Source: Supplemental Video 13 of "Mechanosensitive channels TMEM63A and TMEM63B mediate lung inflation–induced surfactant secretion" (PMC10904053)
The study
The authors ask how alveolar type 2 (AT2) epithelial cells, which make and secrete pulmonary surfactant, sense lung inflation. They delete Tmem63a and Tmem63b in AT2 cells of adult mice with tamoxifen-inducible Sftpc-CreERT2 ("Sftpc-63ab") and image lungs removed from the animal.

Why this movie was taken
It is one of a set comparing Sftpc-63ab lungs with Sftpc-CreERT2 control lungs. An AAV carrying Cre-dependent jGCaMP7s-mCherry was instilled into the airway, so Cre-positive AT2 cells express the calcium sensor jGCaMP7s (green, brighter when calcium rises); the mCherry reference is not shown. Single panel, fluorescence microscopy of an intact ex vivo lobe, filmed after mechanical ventilation (1 Hz) through a tracheal catheter. The printed label says Sftpc-63ab, inflatable lobe (one the ventilator could still inflate), post-ventilation, 10x speed. Frame interval, tidal volume and scale are not given for this movie; there is no clock.

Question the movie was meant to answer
What does calcium do over time in AT2 cells lacking both channels after the lobe has been ventilated?

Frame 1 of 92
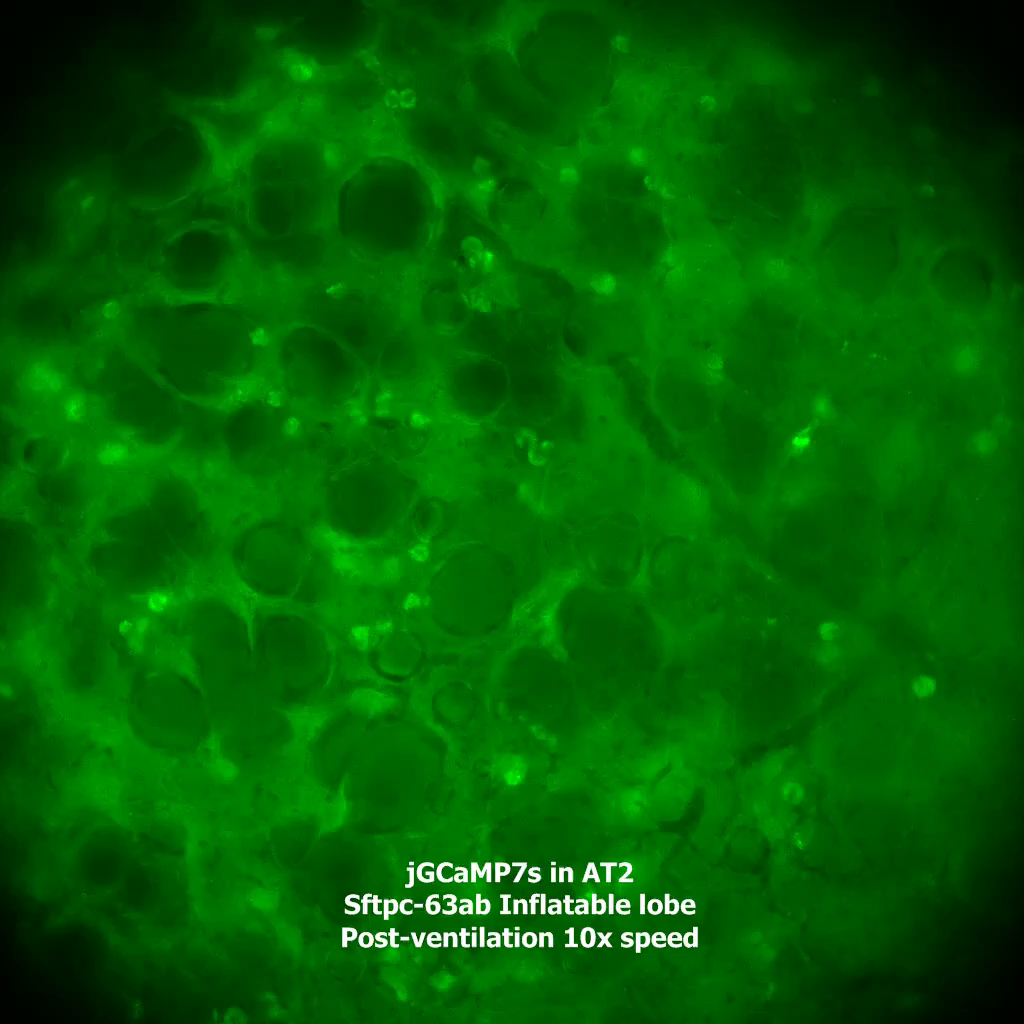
The alveoli of this lobe are open and held apart by thin septa, with AT2 cells tucked into those walls. The rounded dark areas are probably airspaces, though the smallest sharply rimmed ones could be air bubbles trapped in liquid. Scattered among them, singly or in small clusters, are compact bright cells, the likely jGCaMP7s-expressing AT2 cells. Several look like rings with dim centres, as expected if the cytosolic sensor is kept out of the nucleus and the surfactant-storing lamellar bodies. The hazy septa and fine fibres are probably out-of-focus signal and tissue autofluorescence.

In normal lung, inflation stretches AT2 cells and raises their cytosolic calcium, which drives lamellar bodies to fuse with the apical membrane and release surfactant, lowering surface tension so that alveoli stay open. TMEM63A and TMEM63B are candidate stretch-gated cation channels for the first step. Here both are deleted, so the test is whether AT2 calcium still rises or fluctuates after ventilation; a control lobe would be needed to attribute any silence to their loss.

For now, the cells differ in brightness, but one frame cannot separate high calcium from high sensor expression, especially without mCherry. It serves as the starting point for judging each cell against itself.

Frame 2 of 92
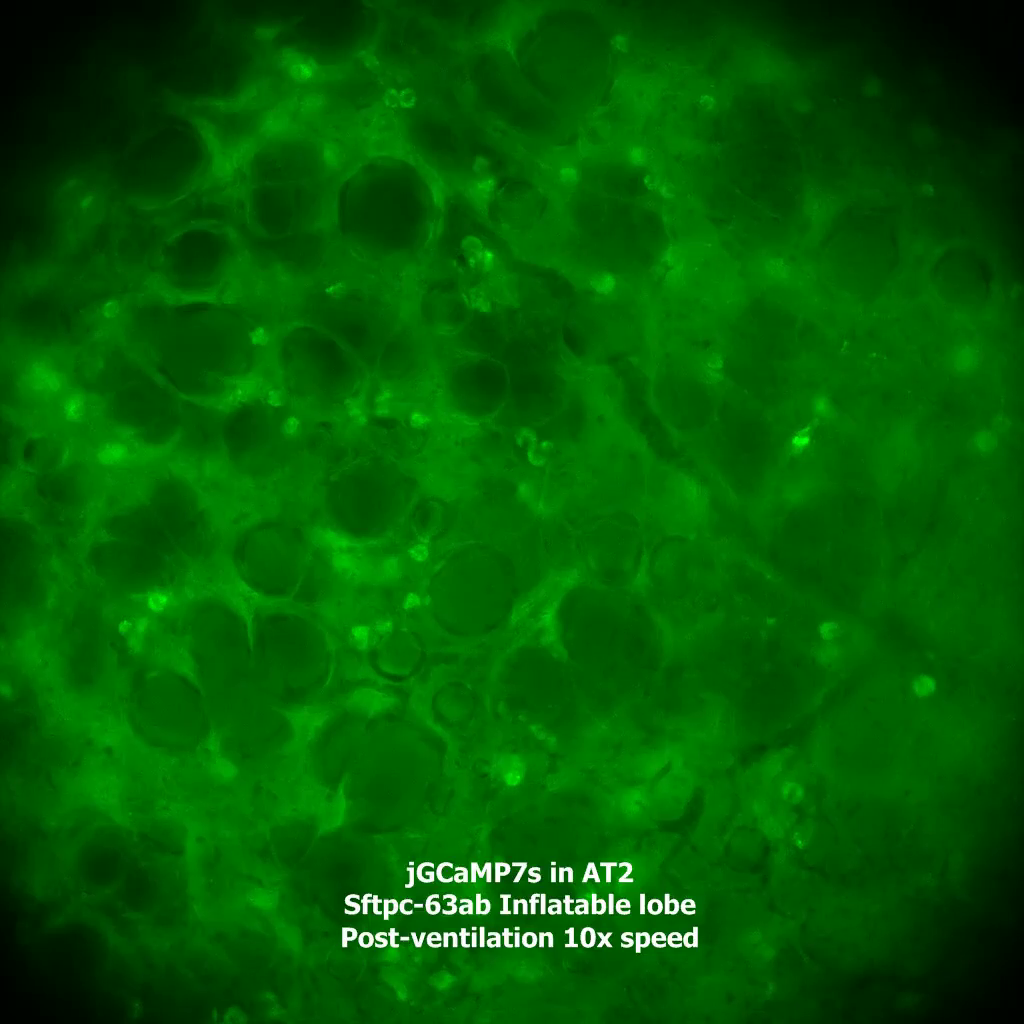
The AT2 cells hold their calcium steady over this single step: each bright cell, including the clusters beside the central airspaces, keeps about the same signal relative to its surroundings, and no dim cell lights up. Cells and septa dim together by about 4%, so this loss does not report calcium. The alveoli also keep their size and shape, so the lobe is neither inflating nor collapsing between these frames and the cells receive no visible new stretch; how much tension their walls already carry cannot be seen.

One quiet interval says little about the missing channels. In other cell types, calcium transients are often separated by long pauses, and AT2 cells with working TMEM63A and TMEM63B could also look still for this long. The persistently bright cells could have raised resting calcium or simply more sensor.

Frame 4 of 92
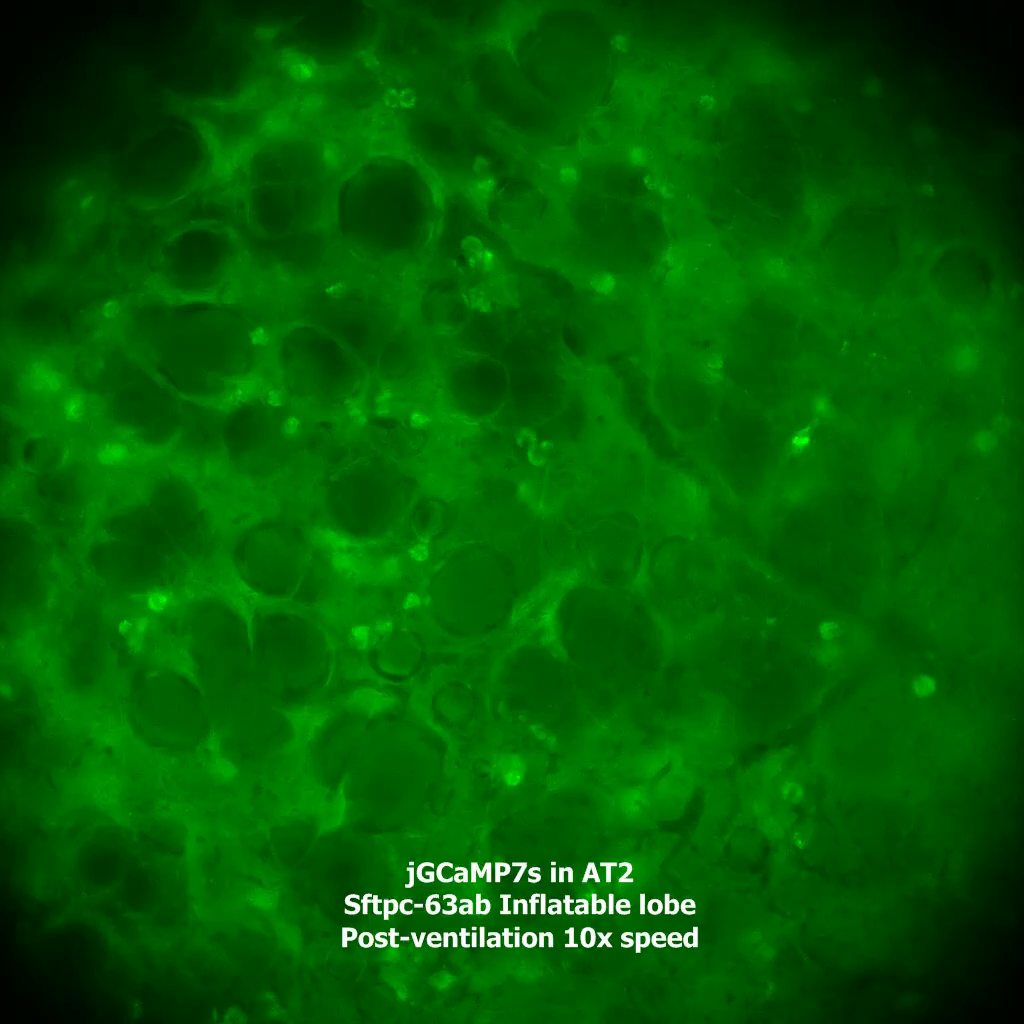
The AT2 cells show no change, but this interval hardly tests them. Cells, septa and airspaces are almost exactly the same in frames 2, 3 and 4, far more alike than in the steps on either side, so the three are probably one exposure shown repeatedly. The stillness of the two isolated bright cells and the ring-shaped group near them is therefore not three separate observations of quiet calcium.

jGCaMP7s is a sensitive variant that dims slowly after calcium falls, so a large transient just before this moment would probably have left a cell glowing and then fading in the frames that follow. Without a known frame interval, that window cannot be put into seconds. Working cells and cells lacking TMEM63A/B would look the same here.

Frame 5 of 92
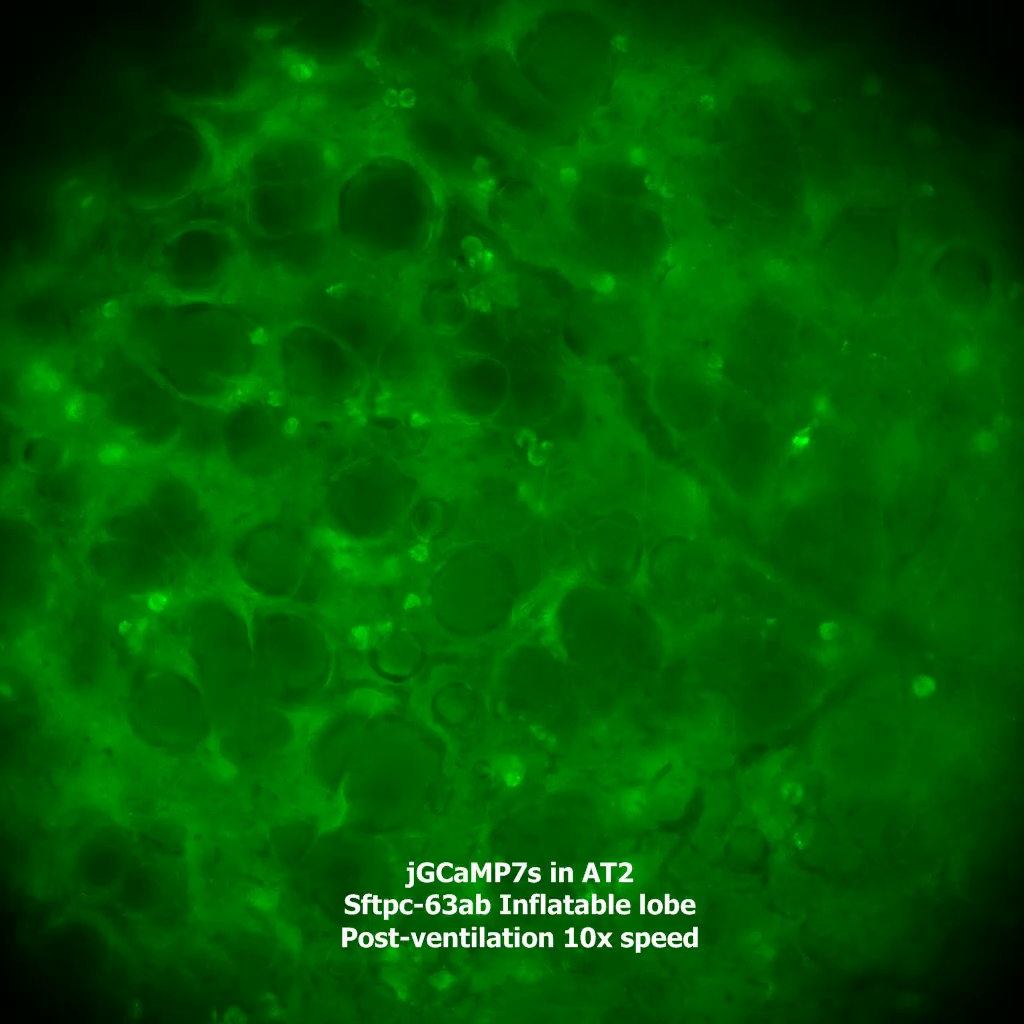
The AT2 cells again keep their calcium steady. In the area with the largest frame-to-frame difference, the cells clustered around the small, sharply rimmed airspaces and the bright cell in the septum below them keep the same signal and outline, and the faint differences are shared with the septa, so they are not a calcium response. The airspaces also keep their shape, so the walls deliver no visible new stretch.

The clustered cells offer one extra check. In other lung preparations, calcium rises can pass between alveolar cells through gap junctions or released ATP, so a transient in one cell might recruit its neighbours. No such spread appears here, but with no initiating cell, this says nothing about whether that coupling works. The stillness remains compatible with loss of TMEM63A/B or with an ordinary pause.

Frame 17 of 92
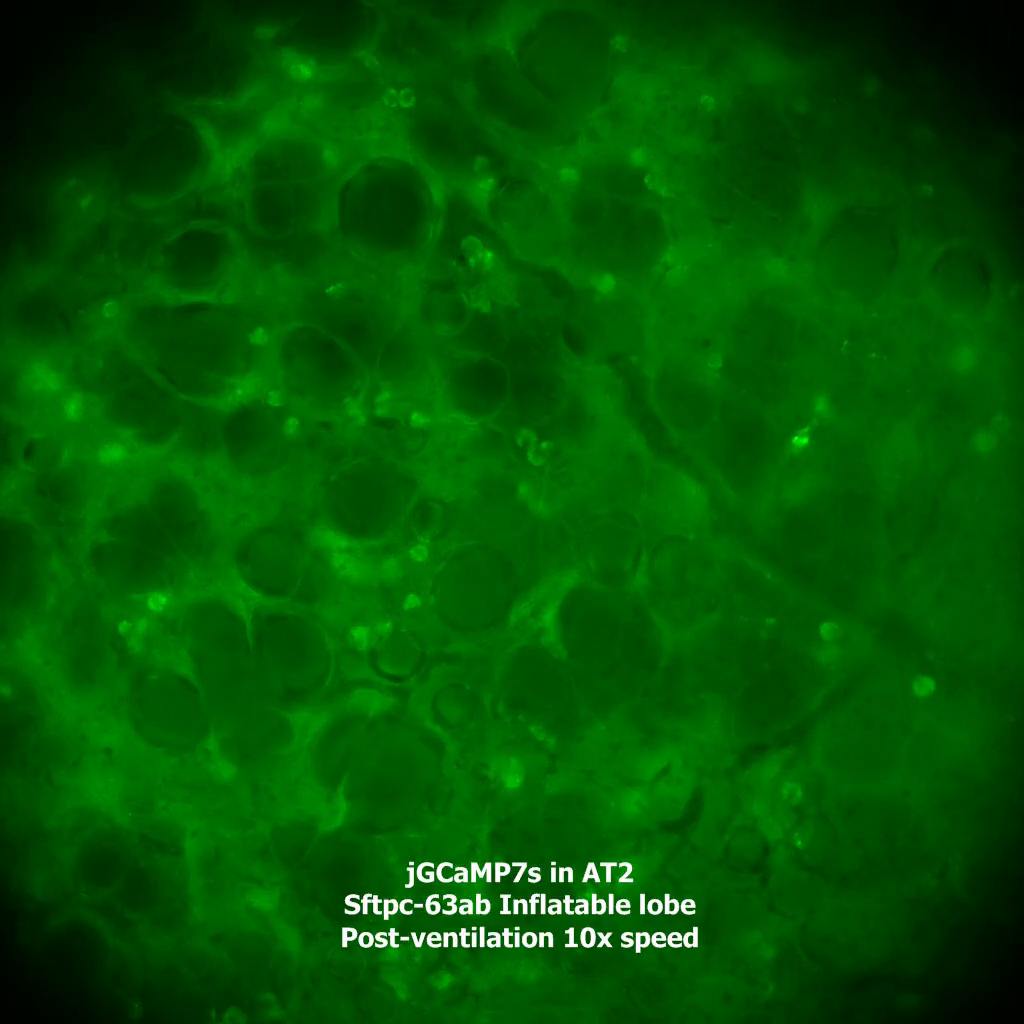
The AT2 cells remain quiet over this longer stretch: the paired ring-shaped cells, the group beside the small sharply rimmed airspace and the isolated cells in the sparser region all stay lit, and none flashes or recruits a neighbour. The dimming, about 6%, is gradual and shared with the septa, so it is probably bleaching rather than calcium falling after ventilation, although without mCherry a small calcium decline could hide within it.

Sustained, non-pulsing signal in the same cells favours a stable resting state, with cell-to-cell differences set by sensor level or baseline calcium. The airspaces also hold their size, so the septal cells receive no obvious new stretch, and there is no sign of alveolar collapse over this interval. This longer silence fits loss of TMEM63A/B-dependent calcium entry somewhat better than before, but only matched control lungs can show whether working cells would have fired by now.

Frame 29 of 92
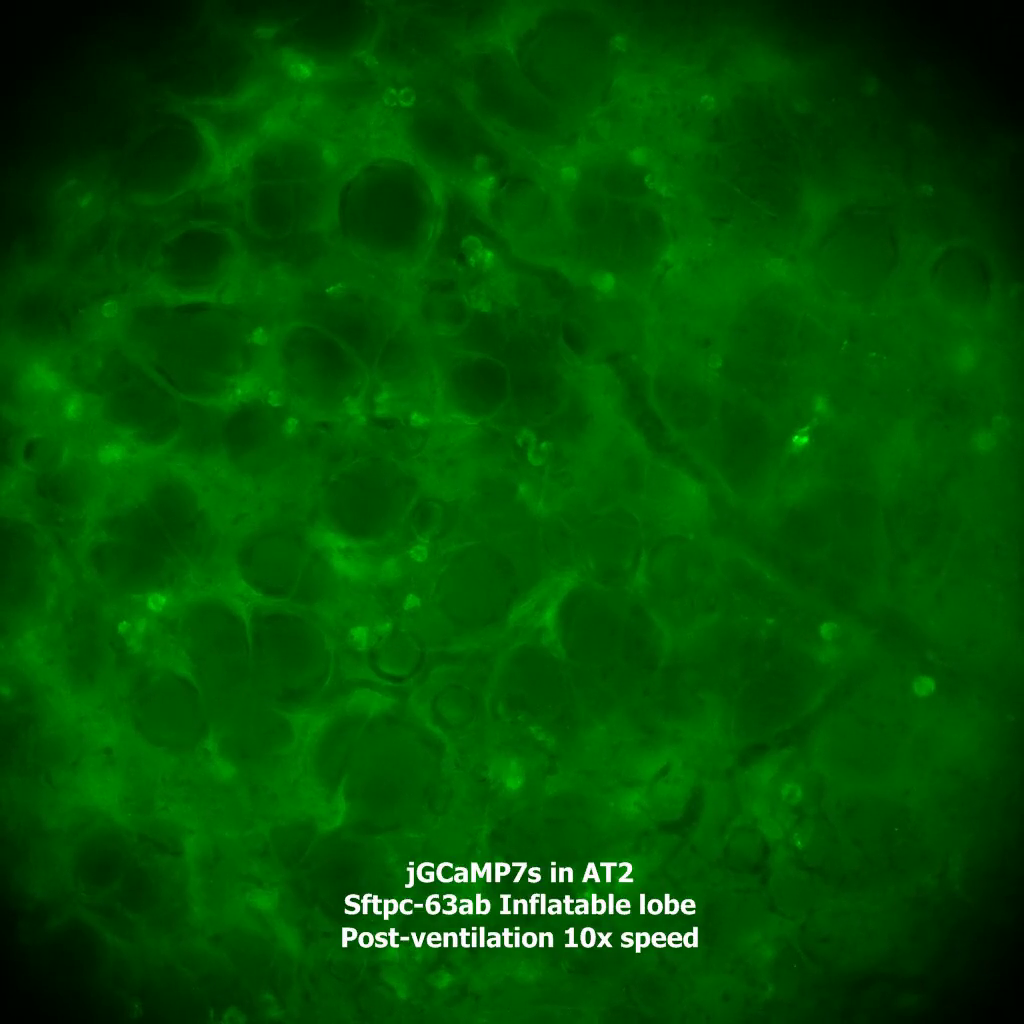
The AT2 cells still show no calcium transients. The ring-shaped pair, the cells flanking the small rimmed airspaces and the isolated cells in the sparser region keep their signal, with only a faint dimming shared by the septa. Some septal fibres and airspace rims sharpen or fade slightly, which probably reflects slow settling of the tissue or a small focus shift. The airspaces do not visibly collapse.

The cells keep their sensor and their outlines, so the silence is unlikely to come from ruptured cells, which would be expected to flood with calcium and then leak sensor. Whether they can still respond is untested, because no stimulus such as ATP is applied to release calcium from internal stores. With no new inflation visible, this interval tests activity that outlasts ventilation, not the response during a stretch. The persistent quiet fits loss of TMEM63A/B, with the control comparison still needed.

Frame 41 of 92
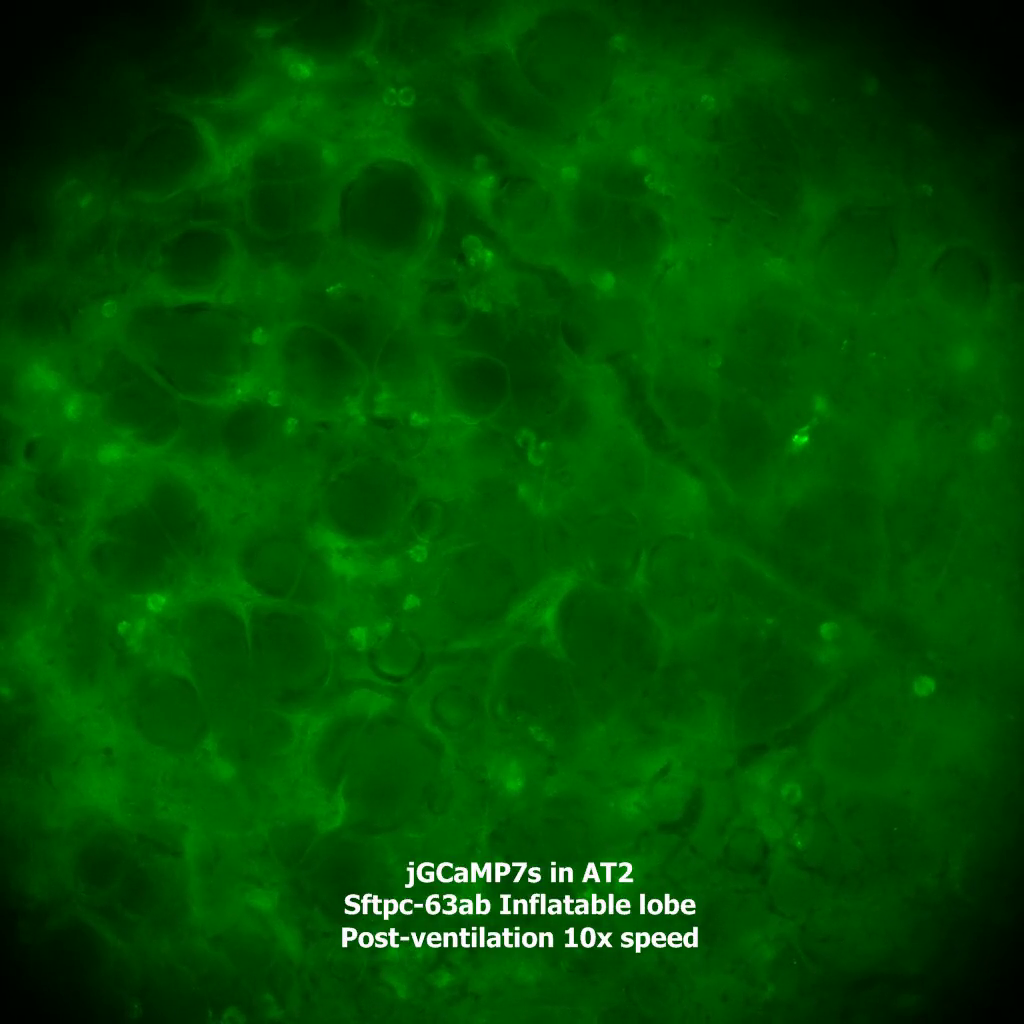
The AT2 cells remain at a steady calcium level: the curled cell group in the central septum, the cells beside the small rimmed airspace and the isolated cells in the sparser region keep their signal relative to their surroundings, and no pulse appears. The dimming, about 4%, is still shared with the septa. Most airspaces hold their shape, but the large round one beside the small rimmed airspace is losing its sharp edge while the septal band next to it stands out more, so the tissue or the fluid in it is probably shifting slowly.

A flat signal means that calcium entry and leak from stores are probably balanced by the pumps that clear the cytosol. In live mouse alveoli, blocking store release abolished the AT2 calcium response to a brief hyperinflation (PMC9529882), so a small entry through the plasma membrane might act mainly by triggering the stores. Losing TMEM63A/B could then remove the trigger while leaving this resting balance intact. That is a guess, since nothing here tests the stores.

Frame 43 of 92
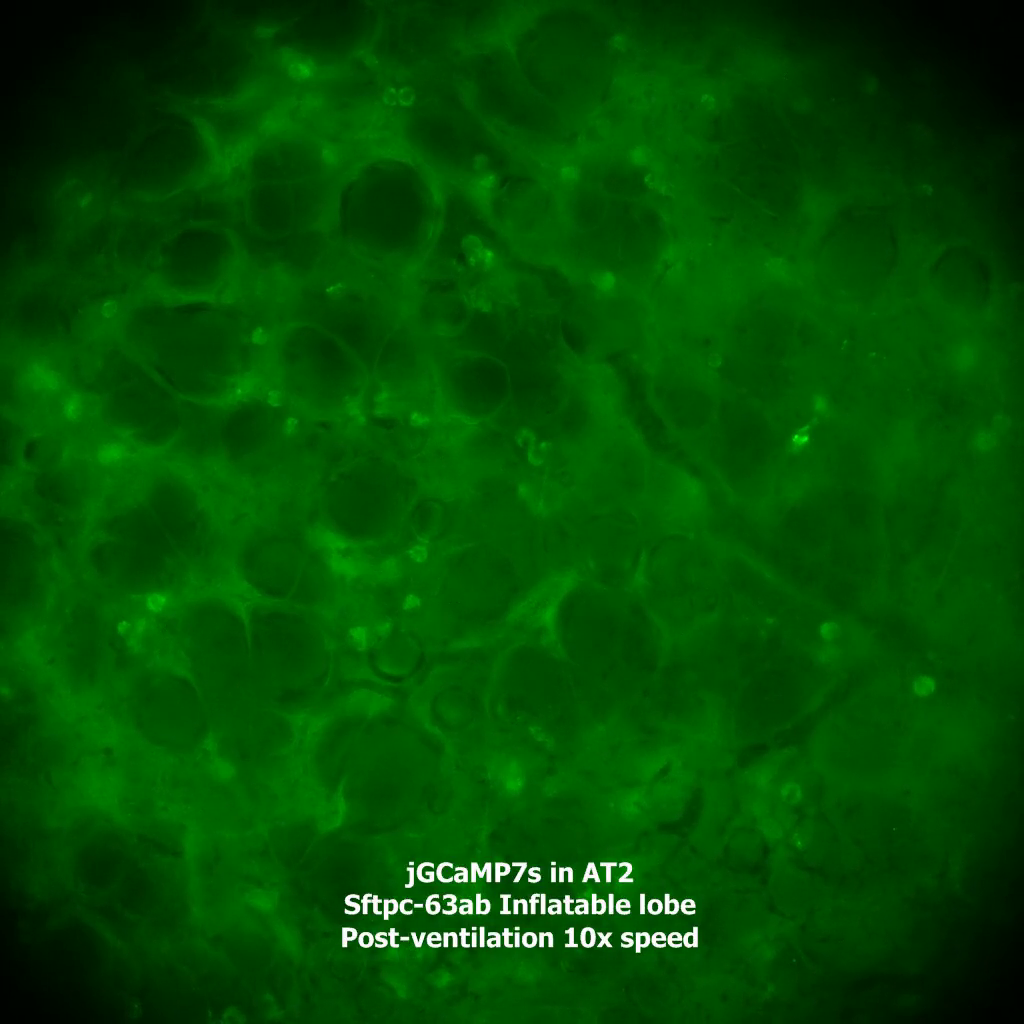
The AT2 cells do not visibly change their calcium over these two steps. The cells along the septa between neighbouring airspaces, and those beside the small rimmed airspace, keep the same signal relative to the tissue around them. The septa hold their positions too, so neither a calcium response nor a new stretch is apparent.

This quiet applies to calcium averaged through the cytosol, which is what jGCaMP7s reports at this magnification. In cultured AT2 cells, a lamellar body that fuses with the apical membrane can admit calcium locally through P2X4 channels in its own membrane, and so small a signal could go unseen here. The flat record therefore argues against large, whole-cell calcium rises during this interval, but cannot show that surfactant release has stopped. It adds little to the case for TMEM63A/B loss.

